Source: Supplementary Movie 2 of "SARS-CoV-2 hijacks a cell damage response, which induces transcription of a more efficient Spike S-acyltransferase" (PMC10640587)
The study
The authors compare two forms of the enzyme ZDHHC20, Short (canonical) and Long (67 extra amino acids at the N-terminus), including where each is found in the cell.

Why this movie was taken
It follows the Short form in the RUSH assay. Live Vero E6 cells (monkey kidney) express a GFP-tagged ZDHHC20 Short reporter held by a streptavidin hook in the endoplasmic reticulum (ER); adding biotin frees it from the hook (T0). Scarlet-Giantin marks the Golgi. Left: reporter, grey. Middle: Giantin, grey. Right: merge, reporter green, Giantin magenta. Spinning-disk confocal, one frame every 10 s, printed clock 00:00 to 30:00 min. Scale bar 10 µm.

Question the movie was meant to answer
Does the distribution of the reporter, relative to the Golgi marker, change after biotin is added, and if so when and where?

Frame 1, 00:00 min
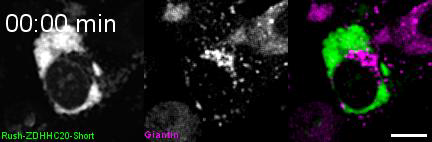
ZDHHC20 is a multi-pass membrane enzyme that attaches fatty acids to cysteines of other proteins, including Spike, so where it resides decides which substrates it can meet. Like other membrane proteins, it is made in the ER; cargo leaving there is normally packed at ER exit sites into COPII carriers and passed to the Golgi, from which it can be retained, recycled or sent onward. The streptavidin hook blocks that first step. Biotin outcompetes the hook's grip and releases a synchronized wave of enzyme, testing whether the Short form can leave the ER and how fast it reaches the membranes marked by Giantin, a golgin of the cis and medial Golgi.

At T0 the cell still holds its reporter before the Golgi. The enzyme fills a dense, lumpy mass beside the nucleus and continues around much of the nuclear rim, with a faint meshwork further out, as expected for ER. The mass is unusually compact, perhaps because overexpressed membrane protein and hook have crowded the ER. Giantin marks a Golgi patch tucked between this mass and the nucleus, plus scattered puncta. The two signals abut but barely overlap, so the Golgi contains little reporter. This separation is the baseline for judging arrival.

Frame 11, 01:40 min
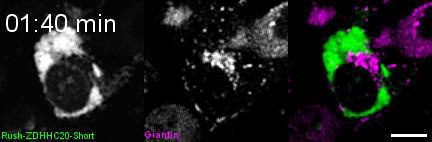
The enzyme has not measurably left the ER in the first 100 seconds. The reporter keeps the same dense mass and nuclear rim, with no new bright puncta that would suggest cargo gathering at exit sites, and the Giantin patch stays nearly free of it. The few overlapping spots along their border were already there at T0, so they are not evidence of arrival. A lag is expected: biotin must enter the cell and displace the hook, then enzyme must diffuse to exit sites and be packed into carriers. In other RUSH cargoes, Golgi filling usually takes several minutes or more.

The Golgi membranes themselves are moving. The Giantin patch becomes looser and reaches a little further along the nucleus, and by 01:40 some scattered puncta appear as short streaks, notably toward the cell edge. These are probably small Golgi elements stretching or travelling along microtubules, though movement during exposure could also draw them out. Because reporter has not entered them, this remodelling does not reflect cargo arrival.

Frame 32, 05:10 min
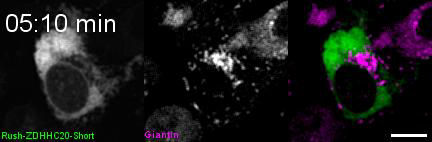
The enzyme is coming loose inside the ER before it reaches the Golgi. The dense deposits dissolve one after another: the small island beside the nucleus is nearly gone by 04:00, the crescent on the far side of the nucleus fades by 04:40, and the large mass dims from its outer edge and is paler throughout by 05:10. Meanwhile the nuclear rim and surrounding meshwork become clearer, so the enzyme is probably spreading through continuous ER membrane. Bleaching alone would not clear the deposits patch by patch while the meshwork gains signal.

This refines the crowding idea at T0: tetravalent streptavidin probably cross-linked enzyme into packed ER membranes, which biotin now unlocks. The roughly three-minute delay may reflect biotin entry and the many bonds to be broken.

The Giantin patch remains largely free of reporter, with overlap limited to its border, and no distinct carriers are visible. Unhooking is therefore evident, but Golgi delivery is not.

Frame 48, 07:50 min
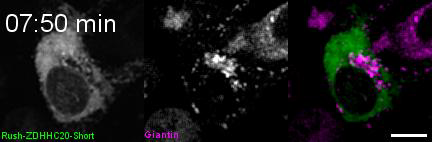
The enzyme now appears to be starting to leave the ER and enter Golgi-associated membranes. Until about 06:30 its main change is further evening-out: the dense mass keeps dimming and loses its lumps, so it approaches the brightness of the surrounding ER, consistent with continued unhooking. From about 07:00 small reporter puncta emerge in the gap beside the nucleus where the Giantin patch lies, and by 07:50 they are clearer and more numerous. Several coincide with Giantin, first mainly along the side facing the mass, then further through the patch.

These puncta are probably cargo concentrated at ER exit sites, in intermediate carriers or in the first Golgi cisternae, which lie too close together to separate here. The paling ER also makes them easier to see, but their increase within the Giantin patch favours real delivery. Most enzyme remains in the ER, so this is the front of the wave. A thin line across the nucleus is probably a fold of reporter-bearing nuclear envelope.

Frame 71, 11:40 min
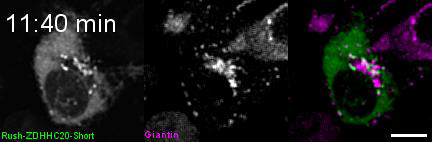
The enzyme is now accumulating in Golgi-associated membranes, confirming the delivery that was only tentative at 07:50. The faint reporter puncta beside the nucleus brighten gradually to about 09:40, then more quickly, joining into short curved elements that by 11:40 are the brightest reporter structures in the cell. Transport is concentrating enzyme from the extensive ER into a small membrane area; a paling background alone would not make these elements brighter.

Filling is uneven. Reporter overlaps Giantin most strongly at the end facing the former ER mass and along the outer side of the patch, while Giantin-rich parts nearer the nucleus remain poor in enzyme. Some bright reporter segments sit beside Giantin rather than on it. Cargo is therefore probably in the ER-Golgi intermediate compartment and early cisternae, though stack polarity cannot be resolved here.

Delivery is not confined to the main Golgi. From about 10:30 reporter collects in puncta at the nuclear rim on the opposite side; the brightest, clear by 11:30, lies on a Giantin element that was there before the reporter arrived. Outlying Golgi elements are probably receiving cargo from nearby ER.

Much enzyme remains in the ER. One small reporter punctum separates from the ER edge far from the main Golgi at 11:10–11:20, but no sustained outward post-Golgi traffic is visible.

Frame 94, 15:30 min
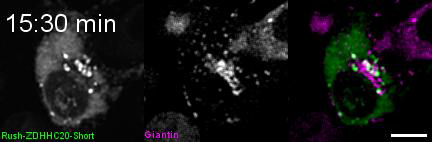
The enzyme keeps concentrating in Golgi-associated membranes, but these now gather into fewer, rounder elements. The short curved segments condense by about 13:00 into compact bodies that stay in nearly the same places and brighten until 15:30, while the ER pales modestly yet still holds much reporter. ER export therefore probably still outpaces departure from these membranes.

Entry remains selective. Several bodies are rich in both reporter and Giantin, including one at the far end of the patch that becomes prominent, whereas the Giantin strip along the nucleus stays poor in enzyme. Some reporter-rich bodies still lie beside Giantin. Because they persist for minutes, they are less likely to be passing carriers; they may be stable intermediate-compartment elements, swollen cisternae or later Golgi membranes, which these two markers cannot distinguish.

Around 13:00–13:40 a thin reporter-bearing process projects from the patch's outer side, possibly a transport tubule whose direction of transport is unclear. Far from the main Golgi, the small punctum that left the ER edge moves about 2 µm outward by 12:10, then hovers beside a Giantin punctum and is lost by about 14:50. It may be a carrier or an outlying Golgi element; a single one is not sustained outward traffic.

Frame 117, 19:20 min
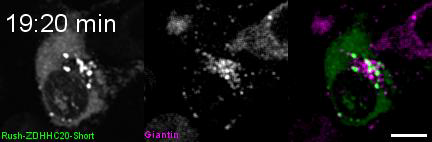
The Golgi-associated membranes are still gathering enzyme, and it overlaps Giantin about as well as before. The area of the brightest reporter elements grows by about a quarter, while the former ER mass loses about a tenth of its brightness, so supply from the ER probably continues. Over the same minutes the Giantin patch loses its dense strip along the nucleus and becomes a shorter, more granular cluster. Reporter-rich bodies look more reporter-dominated, but mostly because reporter reaches the top of the display range and Scarlet fades, as it also does in the neighbouring cell. Most of the brightest reporter still lies where Giantin is richest.

The far-end body is the exception: it loses roughly a quarter of its Giantin relative to the patch, and may be becoming a different Golgi domain. Elsewhere, a partial mismatch could arise within one stack, because Giantin marks cisternal rims whereas cargo can occupy the interior (PMC6294550).

The far-end body stays put until about 18:20, then shifts 1–2 µm toward the cluster by 18:40, so it may be moving with the contracting Golgi. Reporter-bearing lines inside the nuclear outline also brighten, probably folds of the nuclear envelope growing or coming into focus. No sustained outward traffic is visible.

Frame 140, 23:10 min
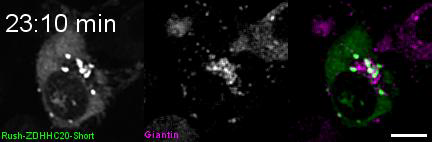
The enzyme is being held and consolidated in Golgi-associated membranes. On the outer side of the Giantin cluster, beaded reporter elements join by about 20:40 into thick, connected segments that overlap Giantin well through 23:10. Cisternae or their reporter-rich domains are probably fusing or packing together. The two bodies facing the former ER mass keep a moderate Giantin signal, about half that of the brightest patch, whereas the far-end body falls to about a quarter. The enzyme therefore occupies membranes of differing Giantin content. The former ER mass pales by a further 8% or so, so slow supply may continue, although bleaching could contribute.

These membranes are also pulled about. At 21:20 one of those two bodies stretches into a tapered process about 2 µm long, pointing away from the Golgi; it is compact at 21:30, stretched again at 21:40 and largely retracted by 21:50. Motors may draw out such tubules repeatedly, but no carrier is seen to detach. The far-end body moves away from the cluster, by about 1 µm between 20:40 and 21:20 and about 2 µm by 22:10, then stops, weakening my earlier idea that it simply follows a contracting Golgi. Sustained traffic toward the cell surface remains undetected.

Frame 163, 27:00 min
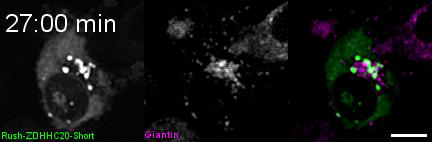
The enzyme is still gathering slowly in a few Golgi-associated elements: their summed brightness rises by roughly 15%, while the former ER mass pales by about a tenth and keeps much of its reporter. Export therefore probably continues at a lower rate, though bleaching may contribute to the paling. The brightest elements exceed the display range, so their true gain could be larger.

The reporter-rich elements remain dynamic. Those on the outer side of the Giantin cluster stay joined in a branched mass that repeatedly changes shape. Of the two bodies facing the former ER mass, the one nearer the nucleus has a faint streak beside it at 23:20–24:00, lying 2 µm or more toward the ER at 23:40, possibly a thin tubule or a carrier; the body itself lengthens until 25:00 and then rounds up. The other stretches briefly at 26:20. A faint punctum between them at 25:40 could be an exchange carrier, but its path is not resolved. Giantin becomes a more compact core, which the outer reporter mass overlaps while the two bodies border it.

The far-end body moves 1–2 µm back toward the cluster, mostly after 25:40. Its back-and-forth motion suggests a tethered or motor-pulled Golgi element rather than a departing carrier. Sustained traffic toward the cell surface remains undetected.

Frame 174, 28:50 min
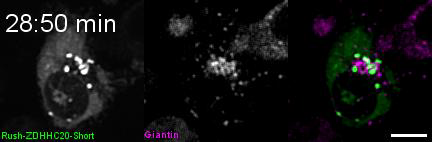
The enzyme's distribution is now nearly steady, while the membranes holding it keep being drawn out and taken back. The branched mass sends a process toward the nucleus at 27:20. By 27:40 it is beaded and about 2–3 µm long, with its tip close to the far-end body, but no joining is visible. It shortens by 28:00, and by 28:30 this part of the mass has become a curved, nearly closed loop, which is more compact at 28:50. Motor pulling followed by retraction and local fusion or folding is a likely cause, with no carrier seen to detach.

The two bodies facing the former ER mass change shape but persist, and the far-end body now only jitters. Giantin's tail toward that body breaks into separate puncta, leaving a granular core that reporter still borders and partly overlaps. A reporter-bearing ring persists within the nuclear outline, probably an envelope invagination cut across. Faint extra folds join it at 28:50, so a slight focus shift may contribute to these last shape changes.

The ER stays about as bright, and sustained outward traffic remains undetected. Because the brightest elements exceed the display range, the steadiness concerns the visible distribution rather than the exact amount held.

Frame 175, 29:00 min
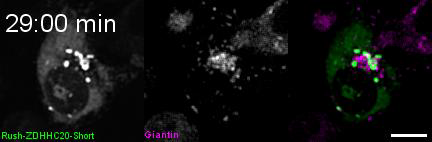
The enzyme's distribution is unchanged, with no new transport step in these 10 seconds. The nucleus, the ER, the Golgi and the neighbouring cells all shift together by a little over 1 µm, so this is movement of the field, not traffic within the cell. Relative to that shift, the two bodies facing the former ER mass, the branched mass and the far-end body keep nearly the same arrangement, as expected for membranes retaining enzyme rather than releasing it as carriers.

The loop in the branched mass is less distinct but still encloses a small gap, and Giantin's puncta toward the far-end body look slightly more clustered. A small focus change could explain both, so neither is good evidence of remodelling. The reporter-bearing ring within the nucleus persists essentially as before. Reporter still borders and partly overlaps the Giantin core, and much enzyme remains in the ER.

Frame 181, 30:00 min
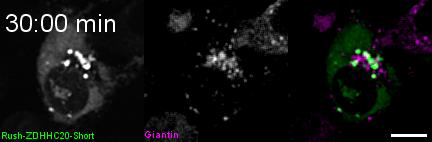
The enzyme ends the half hour with its distribution nearly steady, held in reporter-rich elements in and around a Giantin core while much of it remains in the ER. The holding membranes keep moving. The far-end body shifts a little over 1 µm toward the cluster, mostly between 29:30 and 29:40, while its neighbours barely move, so it was probably pulled by a motor or tether. The branched mass keeps a small internal gap that changes shape, while its main part narrows into a thick rod and its side branch dims by 30:00. The body nearest the nucleus extends a short process toward the ER, but no carrier detaches. The ring within the nucleus becomes an irregular patch, so refolding or a focus change may contribute.

Giantin loosens into separate granules, with reporter still bordering and partly overlapping it. The Short form therefore leaves the ER, becomes detectable near Giantin from about 7 minutes and accumulates there. Sustained surface-directed traffic was not seen, although dim or fast carriers could escape detection.

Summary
ZDHHC20 Short is a membrane enzyme made in the ER, and its location decides which proteins it can acylate. Biotin frees it from its hook so that its export can be timed. At 00:00 the enzyme filled dense ER deposits and the nuclear rim, while the Giantin-marked Golgi held little. Nothing measurable left by 01:40. From about 03:00 to 06:30 the deposits dissolved and the enzyme evened out through the ER, probably as cross-links were broken. Reporter puncta emerged at the Giantin patch from about 07:00 and were clear by 07:50. They brightened into curved elements by 11:40, then condensed into compact bodies by 15:30. Accumulation continued more slowly to about 27:00: the former ER mass lost about a quarter of its brightness between 15:30 and 27:00 as the Golgi bodies gained. The visible distribution then stayed nearly steady, though the brightest bodies exceeded the display range. The bodies stretched, retracted and joined, while much enzyme stayed in the ER. No sustained traffic toward the surface was seen through 30:00.

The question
Yes, the distribution changes. The reporter moves from ER beside a nearly empty Golgi (00:00) to first puncta within the Giantin patch (about 07:00, clear at 07:50). It then concentrates strongly there (11:40 to 27:00) and persists to 30:00. The change is mainly beside the nucleus, in and around the Giantin cluster. Overlap rises until about 14:30 and then holds, but stays partial.

The movie answers clearly that the reporter leaves the ER and accumulates near the Golgi in this cell. In the companion movie labelled Long, ER deposits dissolve at about the same time, yet no comparable bright Golgi bodies form by 29:50. Unhooking or imaging alone therefore need not produce these bodies, although weaker Golgi entry of Long is not excluded. The movie answers only partly which compartment holds Short and whether it continues onward: neighbouring membranes are unresolved, and dim carriers could be missed. One cell of each form, without a biotin-free control, cannot show how typical this is, and the isoform identity rests on the printed labels.

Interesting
1. Reporter and Giantin overlap only in part (11:40 to 30:00). Scarlet fading and reporter brightening make the later mismatch look larger, but overlap does not clearly fall. Giantin marks cisternal rims while RUSH cargo can fill the interior (PMC6294550), so one stack could give this pattern; later Golgi or intermediate compartment are alternatives. I am confident of the partial mismatch, but not of the cause. The far-end body, which loses Giantin until about 22:40 and then partly regains it, is the best candidate for a changing domain. Super-resolution imaging with ERGIC-53, GM130 and TGN46 at low expression would test this.

2. Small reporter puncta appear at the nuclear rim opposite the main Golgi from about 10:30 and persist to 30:00; the brightest lies on a Giantin element already there. Outlying Golgi elements may receive enzyme directly from nearby ER. My confidence is high for the puncta and low for direct delivery. Sec31 co-imaging and nocodazole treatment, which blocks microtubule transport, would help.

3. Much enzyme remains in the ER at 30:00. Slow release, limited export or Golgi-to-ER recycling could each explain it; in HeLa cells, high hook and cargo expression delays export after biotin (PMC12708715). I am fairly sure of the pool but cannot choose among these. Photoactivating the Golgi pool would reveal return, and varying the biotin dose and expression level would test release and export capacity.

